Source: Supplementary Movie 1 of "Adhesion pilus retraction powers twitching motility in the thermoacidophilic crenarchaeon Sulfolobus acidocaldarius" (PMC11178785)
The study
The authors film live cells of the heat- and acid-loving archaeon Sulfolobus acidocaldarius on glass at 75 °C, and compare the parental strain with strains lacking parts of its type IV pilus systems (surface filaments).

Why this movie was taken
It compares five strains by differential interference contrast (DIC, no fluorescence). Layout, three columns by two rows: top left, text and clock; top middle, MW001 (parental strain, called wild type); top right, aapF deletion (adhesion pilus assembly protein); bottom left, arlJ deletion (archaellum platform protein); bottom middle, upsE deletion (assembly ATPase of the UV-inducible pili); bottom right, upsE arlJ double deletion. Coloured lines are computer-generated tracks of individual cells; the colours tell tracks apart and are not a stain. Out-of-focus cells and debris were meant to be ignored by the tracking. One frame per second; the printed clock runs from 00:00 to 04:59 min. Scale bar 2 µm.

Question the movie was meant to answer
How, if at all, do surface-attached cells of each strain change position over five minutes, and do the strains differ?

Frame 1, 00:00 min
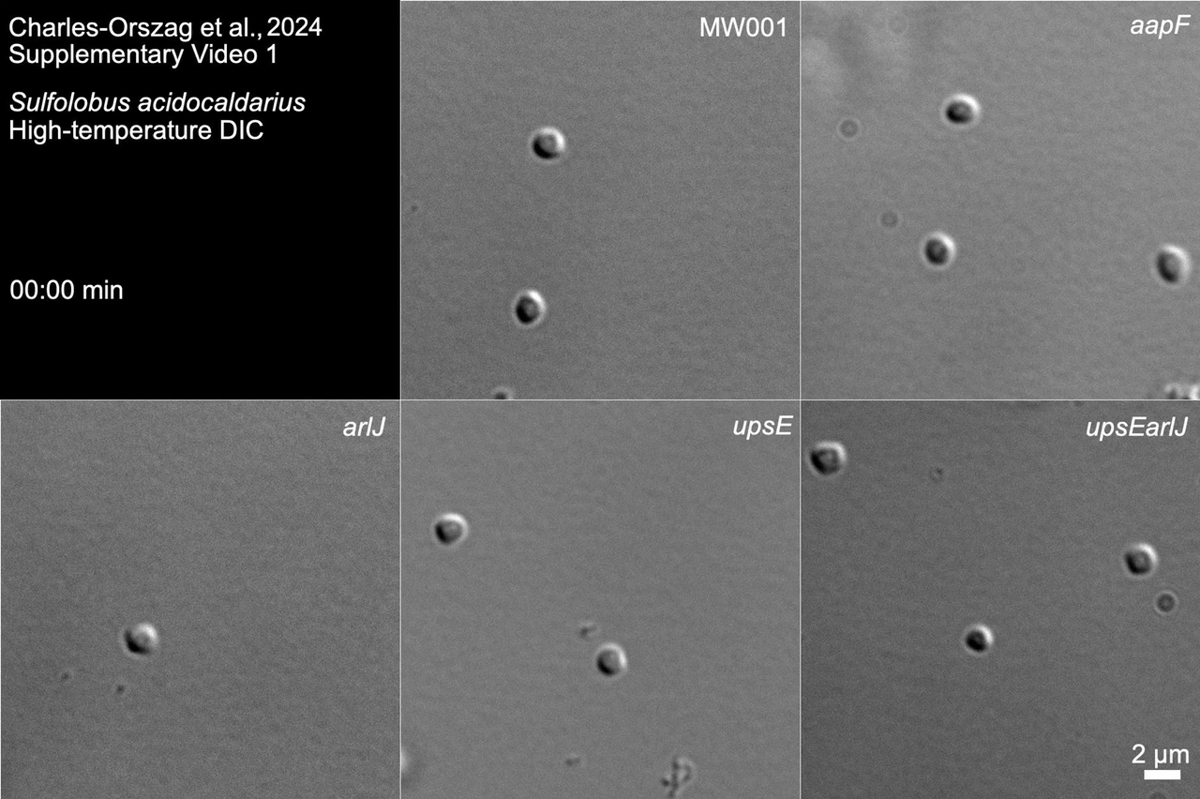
Each cell is a *Sulfolobus acidocaldarius*, a roughly spherical archaeon with a single membrane under a protein S-layer, living at about 75 °C in acid. From other work, it builds three filaments with related type IV pilus-like machinery, in which an ATPase and a membrane platform protein add pilin subunits at the base. The archaellum rotates for swimming, Aap pili hold cells to surfaces, and Ups pili, induced by UV, bring cells together for DNA exchange. Many bacteria crawl (twitch) by extending, attaching and retracting such pili, usually with a dedicated retraction ATPase, PilT; archaea lack a recognised PilT.

The deletions separate the candidates. Without AapF, cells should lack Aap pili; without ArlJ, archaella; without UpsE, Ups pili. The double mutant should keep only Aap pili, so it tests whether these suffice for any movement.

At time zero all five strains lie as sparse single cells, one to three per field, about 1–1.5 µm across, rounded to slightly angular. None touches another, so cell-to-cell pulling is unlikely at the start. Their sharp DIC relief places them near the glass, but filaments are too thin to see. The similar shapes suggest no gross defect from the deletions. With no tracks yet, neither firm attachment nor motility can be judged.

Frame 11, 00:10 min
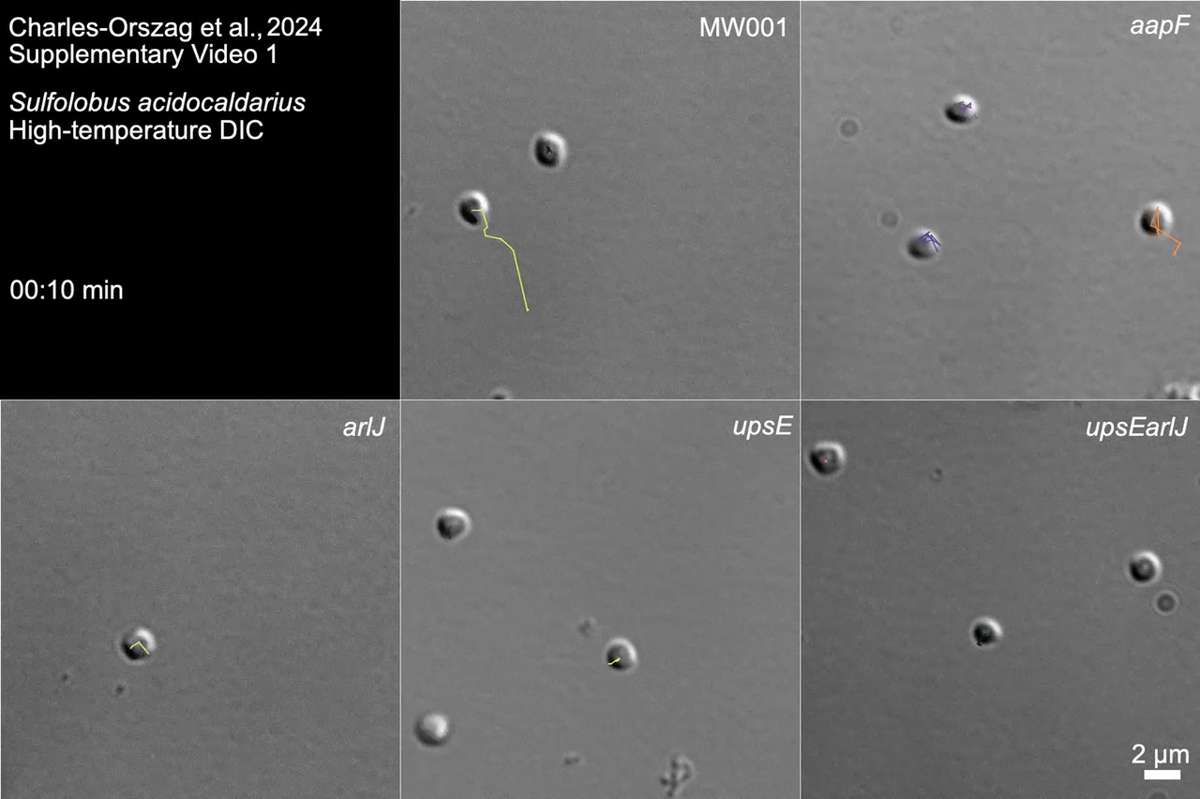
A parental (MW001) cell travels about 6 µm across the glass while its neighbour barely shifts, so bulk flow or stage drift is unlikely. It holds for two seconds, jumps over 3 µm within one second, then continues in shorter, turning steps while staying in focus. This stop-and-go path fits twitching: pili anchor and pull, and the jump might be a slingshot when a tensed filament lets go. A brief archaellum-driven hop is still possible.

Two *aapF* cells fidget back and forth with little net travel. The third blurs and swings more than 2 µm within one second, then keeps blurring, sharpening and shifting around its new place, so it is probably bobbing on a loose tether. That suggests weak attachment without Aap pili, with Brownian motion or the remaining filaments shaking the cell; speed alone does not mark crawling.

The *arlJ*, *upsE* and double-mutant cells shift only about half a micrometre, too little to call motility. A newcomer in *upsE* moves in blurred and sharpens, probably settling from the liquid. Ten seconds and so few cells cannot yet rank the strains.

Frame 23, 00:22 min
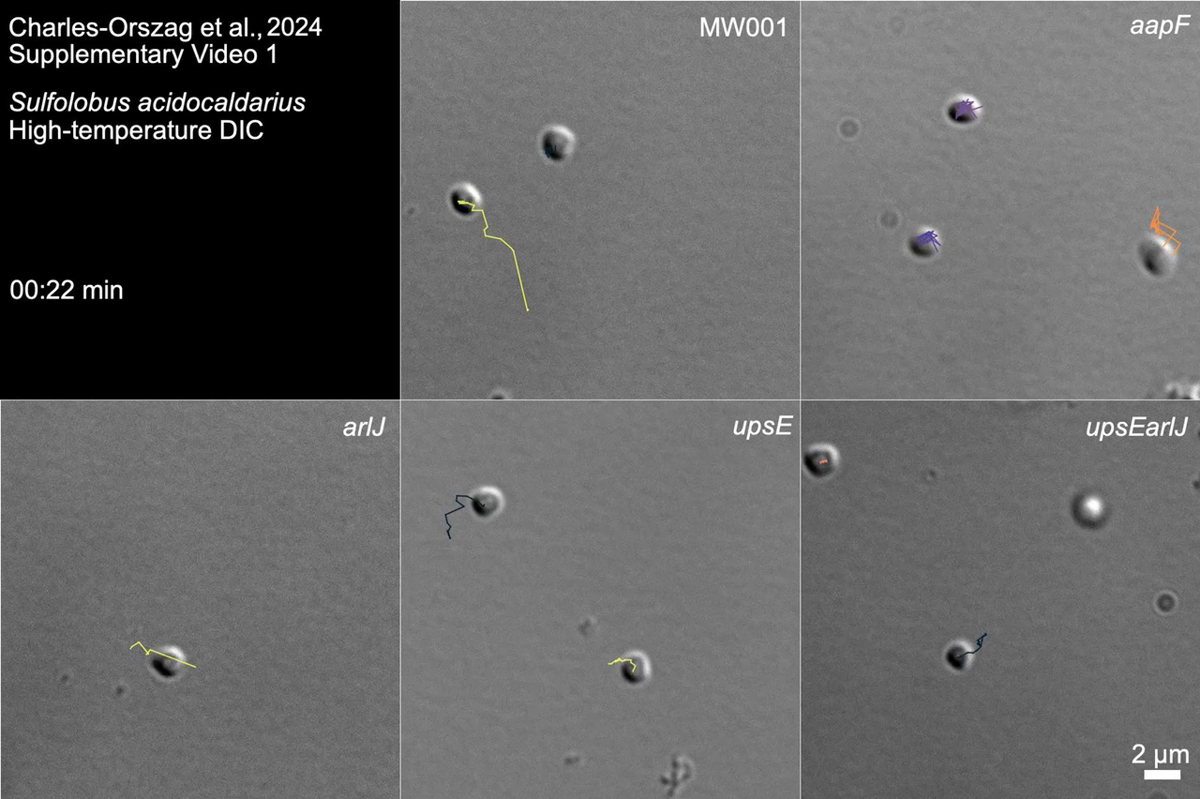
Cells with only Aap pili can shift position: after lying still for several seconds, one *upsE arlJ* cell creeps about 2 µm in short steps, staying in focus. A companion loses its sharp relief around 00:18 and drifts about 4 µm on a different heading, so it probably detached; a third stays put. Differing paths argue against shared flow and tentatively point to Aap pili pulling.

The *arlJ* cell stays within about 1 µm until about 00:20, then sets off, covering about 1.5 µm by 00:22 in focus. Without an archaellum, swimming is unlikely, so a pilus pull is a fair guess. The straight 3 µm stroke drawn ahead of it from 00:15 is not a dart: the cell itself does not leave its place then, so the track line is no evidence for a filament stretching and recoiling.

One *upsE* cell takes turning steps, briefly blurring as if partly lifted, then rests. The *upsE* newcomer leaves the field, so it was passing, not settling.

The parental walker pauses, while *aapF* cells still jitter, one swinging up to 2 µm and returning, as if tethered.

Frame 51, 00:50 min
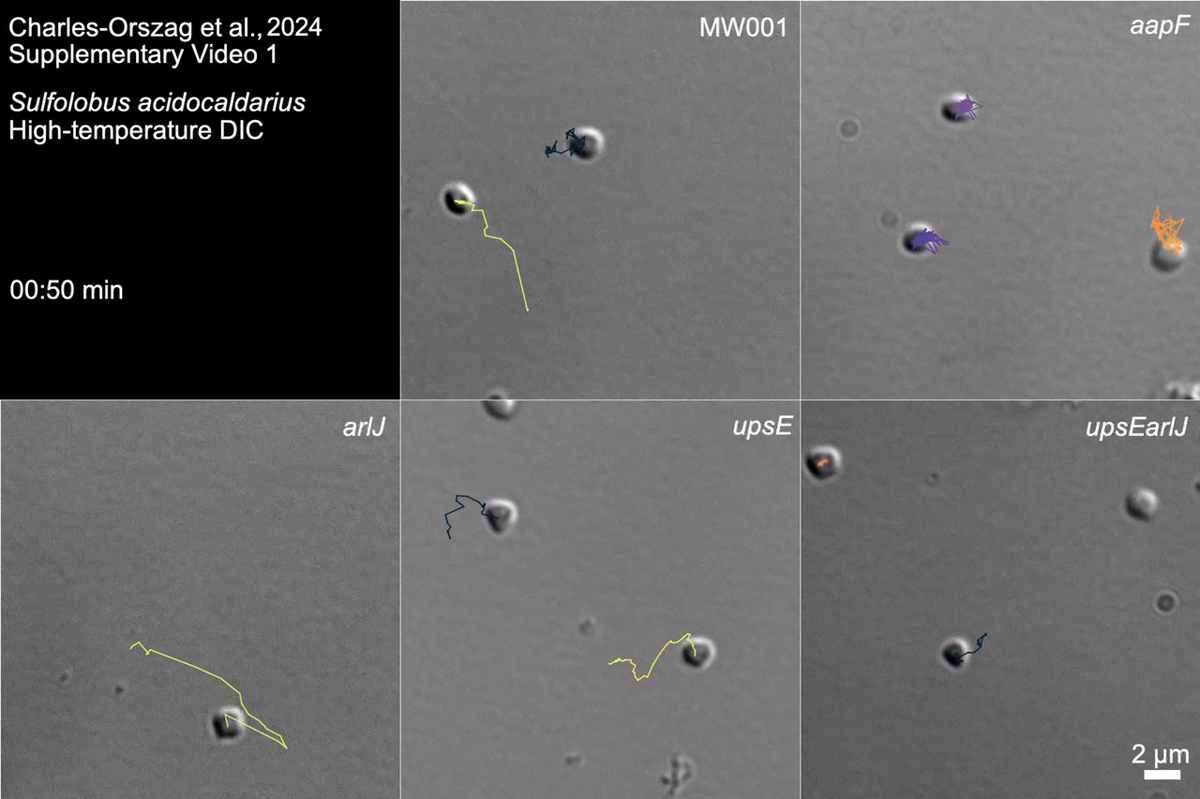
The *arlJ* cell now makes the longest run so far: without an archaellum it covers about 8 µm in 14 seconds, mostly along one heading and in focus. Swimming is therefore unlikely, and pilus pulling remains a good fit, although Aap and Ups pili are both still available. Between 00:36 and 00:41 it reverses by about 3 µm and blurs, then sharpens by 00:50. It probably lifted off the glass, perhaps recoiling on a tensed filament, and reattached.

An *upsE* cell advances 3–4 µm in turning steps while its neighbour shifts under 1 µm, so movement does not require UpsE. The parental walker rests, while the second parental cell wanders within about 2 µm.

The *aapF* cells still swing and return, without net walking. A blurred cell seen once near them was probably drifting or swimming overhead.

The double-mutant companion I called detached regains sharp relief and roams several micrometres, so its lift was temporary, whereas the earlier creeper holds still.

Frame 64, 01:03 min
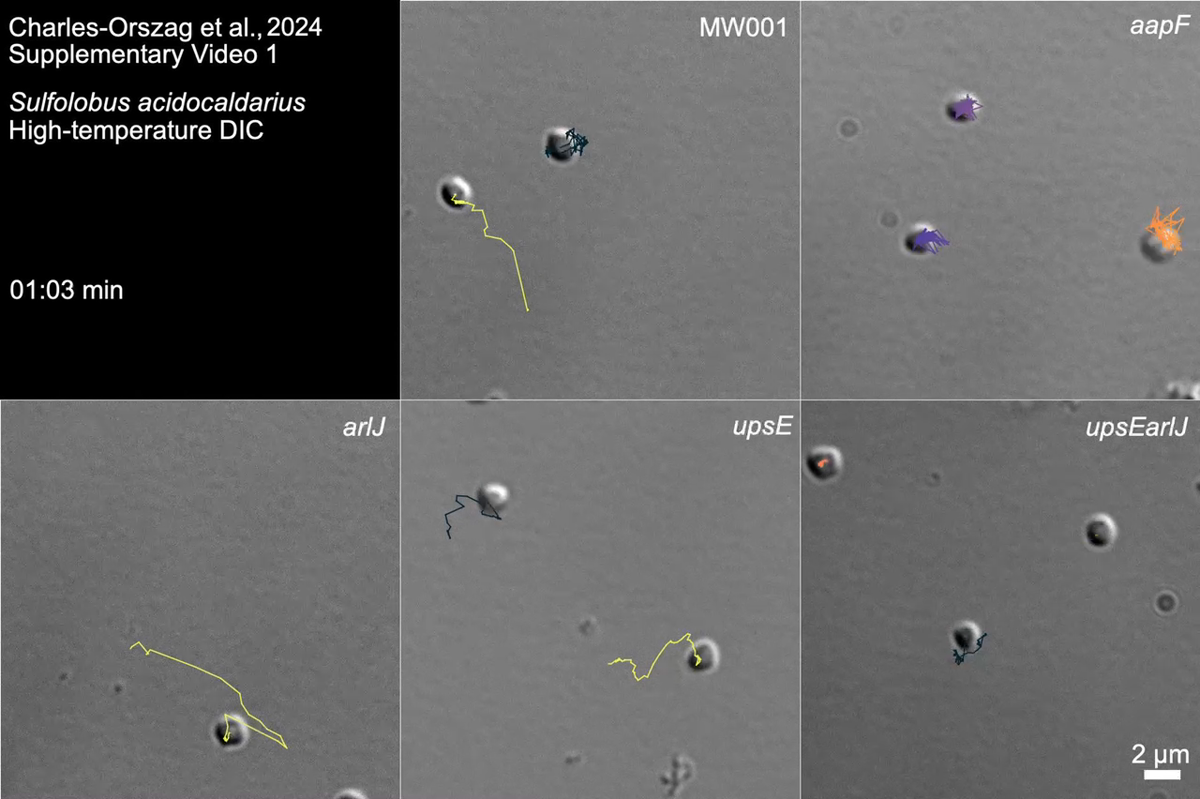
Surface movement comes in bouts, and several cells that travelled earlier are now holding, which fits pili that grip between pulls. The long-running *arlJ* cell shifts only about half a micrometre and the parental walker about as little, both in focus, so firm attachment rather than loss from the glass ended their runs. The second parental cell doubles back by about 1.3 µm near the end, still within its earlier patch.

In the double mutant, the creeper wakes after about 01:00 and turns back by roughly 1 µm, so pausing was reversible and Aap pili remain the likely puller. Its companion shifts nearly 3 µm but stays soft at times, so partial lift and drift could explain that path. The third cell stays fixed.

One *upsE* cell rests, then jumps about 1 µm around 01:02 and loses relief, perhaps as an attachment lets go.

The most mobile *aapF* cell circles the same small area, repeatedly blurring, which strengthens the case for a loose tether, though what holds it is unknown.

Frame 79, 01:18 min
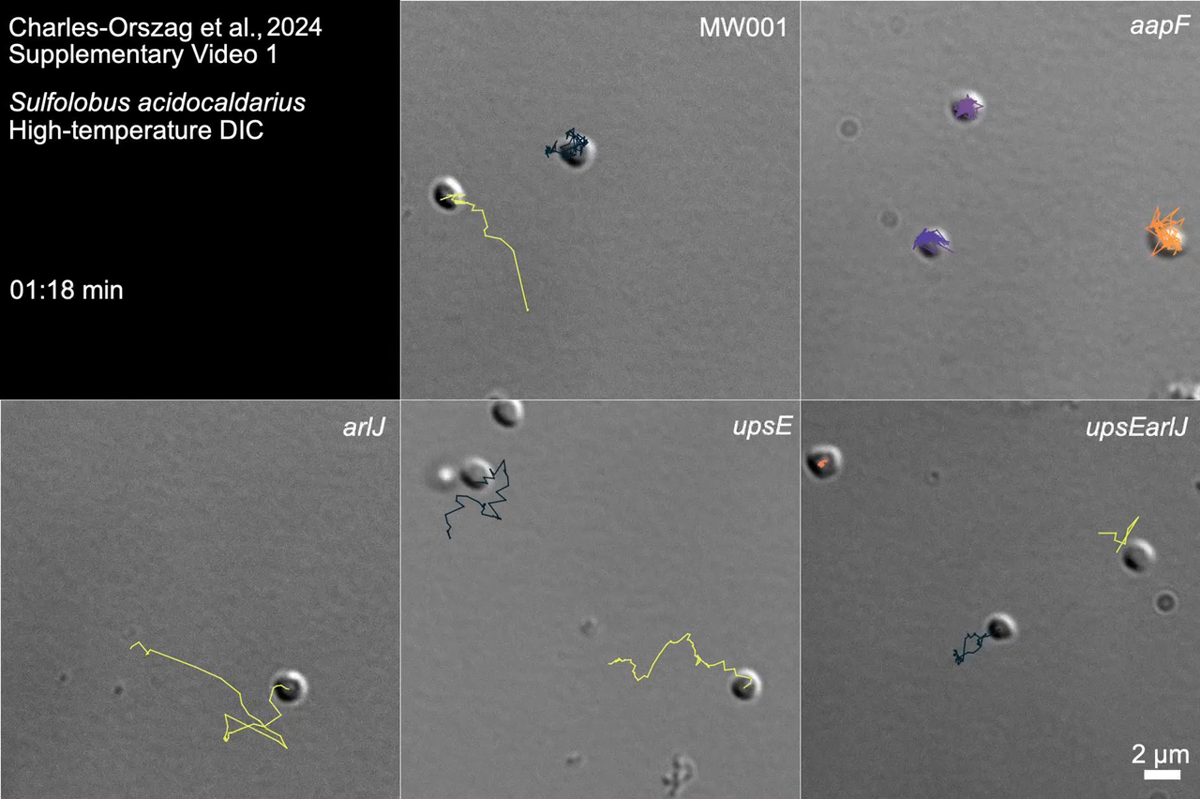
Cells that had been holding resume travel, so the grip between bouts is reversible. The *arlJ* cell stays put for several seconds, then after about 01:06 crosses back toward its outward path and turns away, ending about 4 µm from its rest site and largely in focus. Such a sharp change of heading would be expected if a pilus on another side of the cell took over the pull, though no filament is visible.

The double-mutant creeper advances about 2 µm, still sharp, supporting Aap-driven movement. Its companion swings out, softens around 01:13 and comes partway back, more like a partly lifted, tethered cell.

One *upsE* cell steps about 3 µm. The other moves away from its earlier path, then doubles back, as a blurred body, probably a cell above the glass, comes alongside; contact cannot be judged. Another cell enters nearby.

Both parental cells remain local. The *aapF* cells still swing and return, one blurring near 01:10, without net travel.

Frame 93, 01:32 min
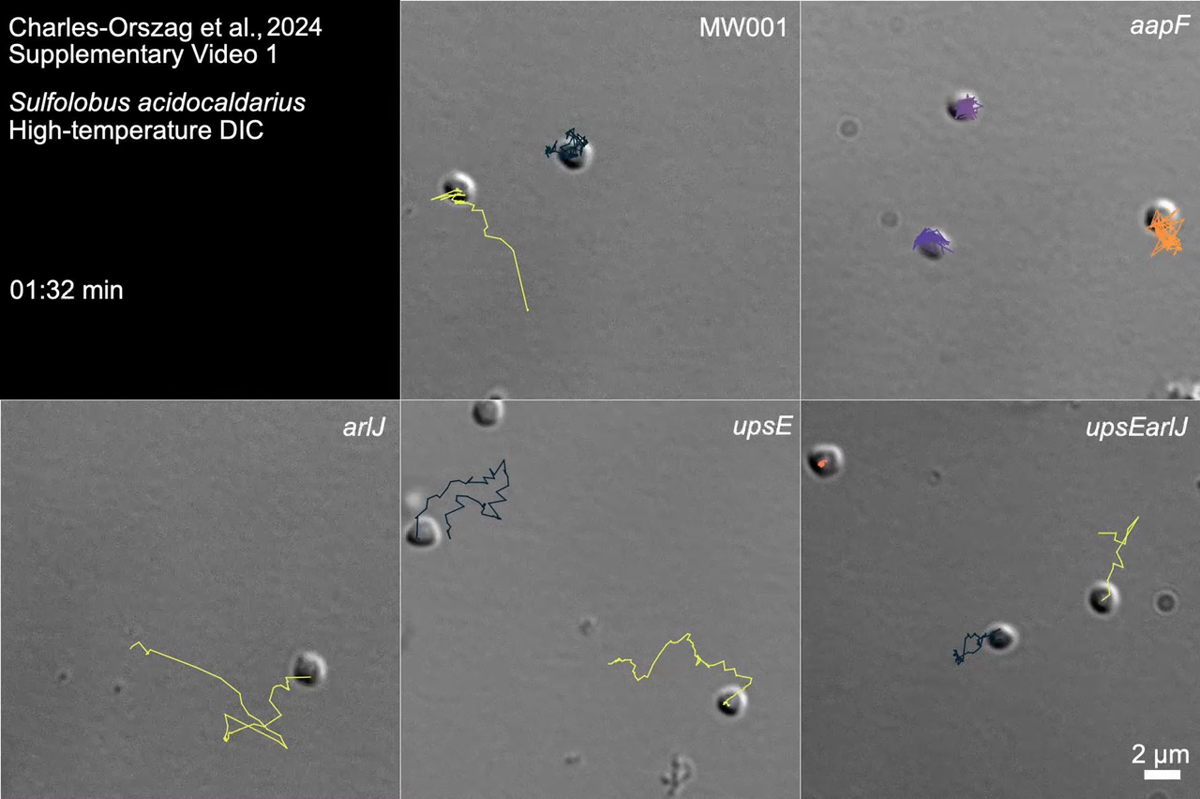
Lifting off the glass and walking look like interchangeable states of one cell. The double-mutant companion, soft until about 01:23, regains sharp relief and then steps roughly 3 µm in one general direction. My tethered-drift reading still suits its earlier swings, but this stretch looks more like crawling, with Aap pili the likely puller. The earlier creeper mostly holds.

One *upsE* cell covers 4–5 µm in short, turning steps. The blurred body beside it has gone by 01:23 while the cell keeps moving, so contact with that body cannot explain the whole run. Another blurred body appears alongside by 01:30. The second *upsE* cell turns back about 1.5 µm, then rests.

The *arlJ* cell grips for about 10 seconds, then shifts just over 1 µm and softens, probably lifting partly. The parental cells stay local.

One *aapF* cell swings over 2 µm between 01:30 and 01:32, but within its old patch. Cells without Aap pili can thus move fast; what they lack so far is net travel.

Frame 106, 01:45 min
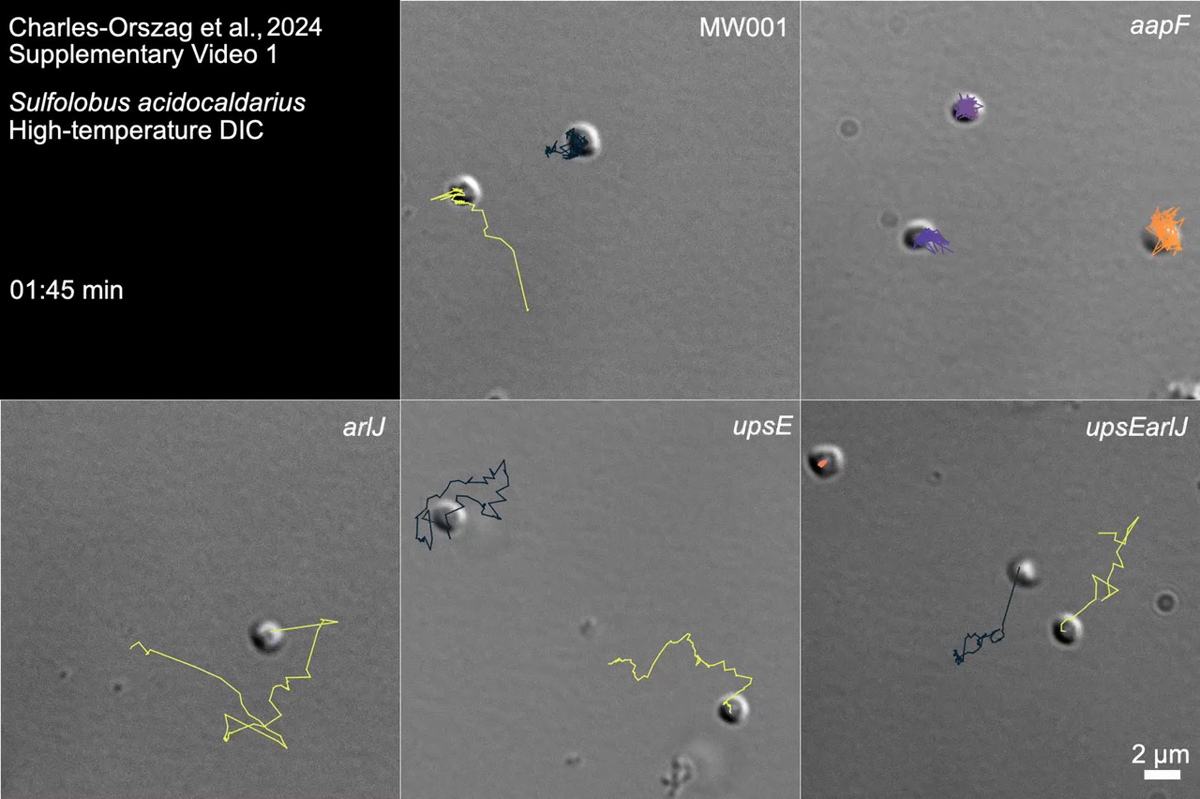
The *arlJ* cell, which lacks an archaellum, switches from a short run to a rapid swing. After advancing nearly 4 µm by 01:40, it softens and moves back about 6 µm between 01:40 and 01:43, including over 3 µm within one second, then comes about 3 µm partway towards its run by 01:45. Fast displacement on this scale therefore does not need an archaellum. A stretched tether recoiling would fit; pulling by opposing pili or drift while partly lifted are alternatives. The track misses this excursion, so its straight strokes need not record single pulls.

The two roaming double-mutant cells trade behaviours. The creeper shifts about 2 µm between 01:36 and 01:38 and softens, continuing more slowly, so it probably lifted partly; its path is weaker evidence for Aap pulling. Its companion backs up about 1 µm, then advances nearly 4 µm, largely sharp, as expected for Aap-driven crawling.

One *upsE* cell rests, then moves about 1.5 µm and softens after a blurred body returns nearby; contact remains uncertain. The other holds. Parental cells stay local, and *aapF* cells still jitter without net travel.

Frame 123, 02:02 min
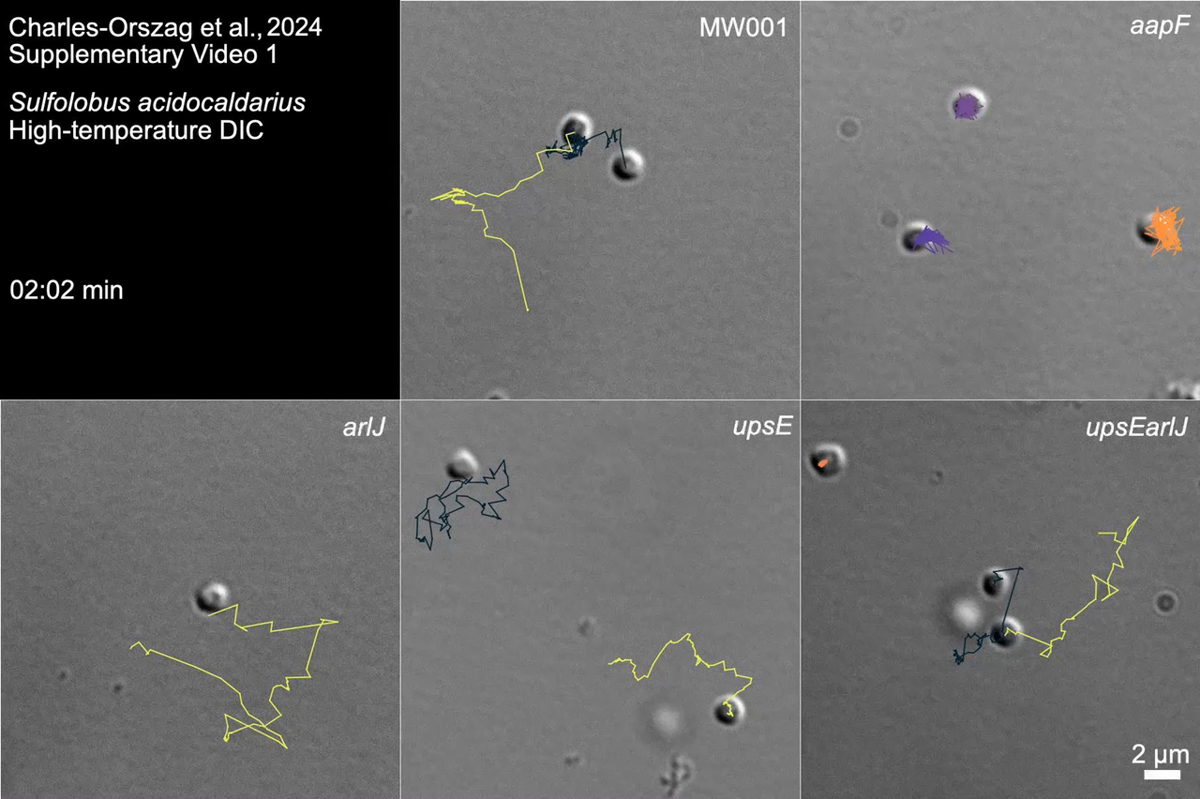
The parental walker leaves a patch it held for over a minute, so its long rest was a reversible grip, not an end to motility. After about 01:48 it covers roughly 7 µm in short steps along one general heading, mostly in focus, as expected if pili on its leading side do most of the pulling. It enters ground its neighbour had begun to vacate. That neighbour then steps about 2 µm away after 01:59; the bodies never visibly touch, and no filament link can be judged.

The *arlJ* cell holds until about 01:56, then advances nearly 3 µm. In the double mutant, the companion travels over 3 µm while sharp, again pointing to Aap pili. A blurred body crosses beside the pair at 02:02. If it is the one seen at 01:59, it moved about 10 µm without an archaellum, suggesting drift that attached cells did not follow.

One *upsE* cell moves about 3 µm and softens; the other holds. The *aapF* cells still swing within their patches.

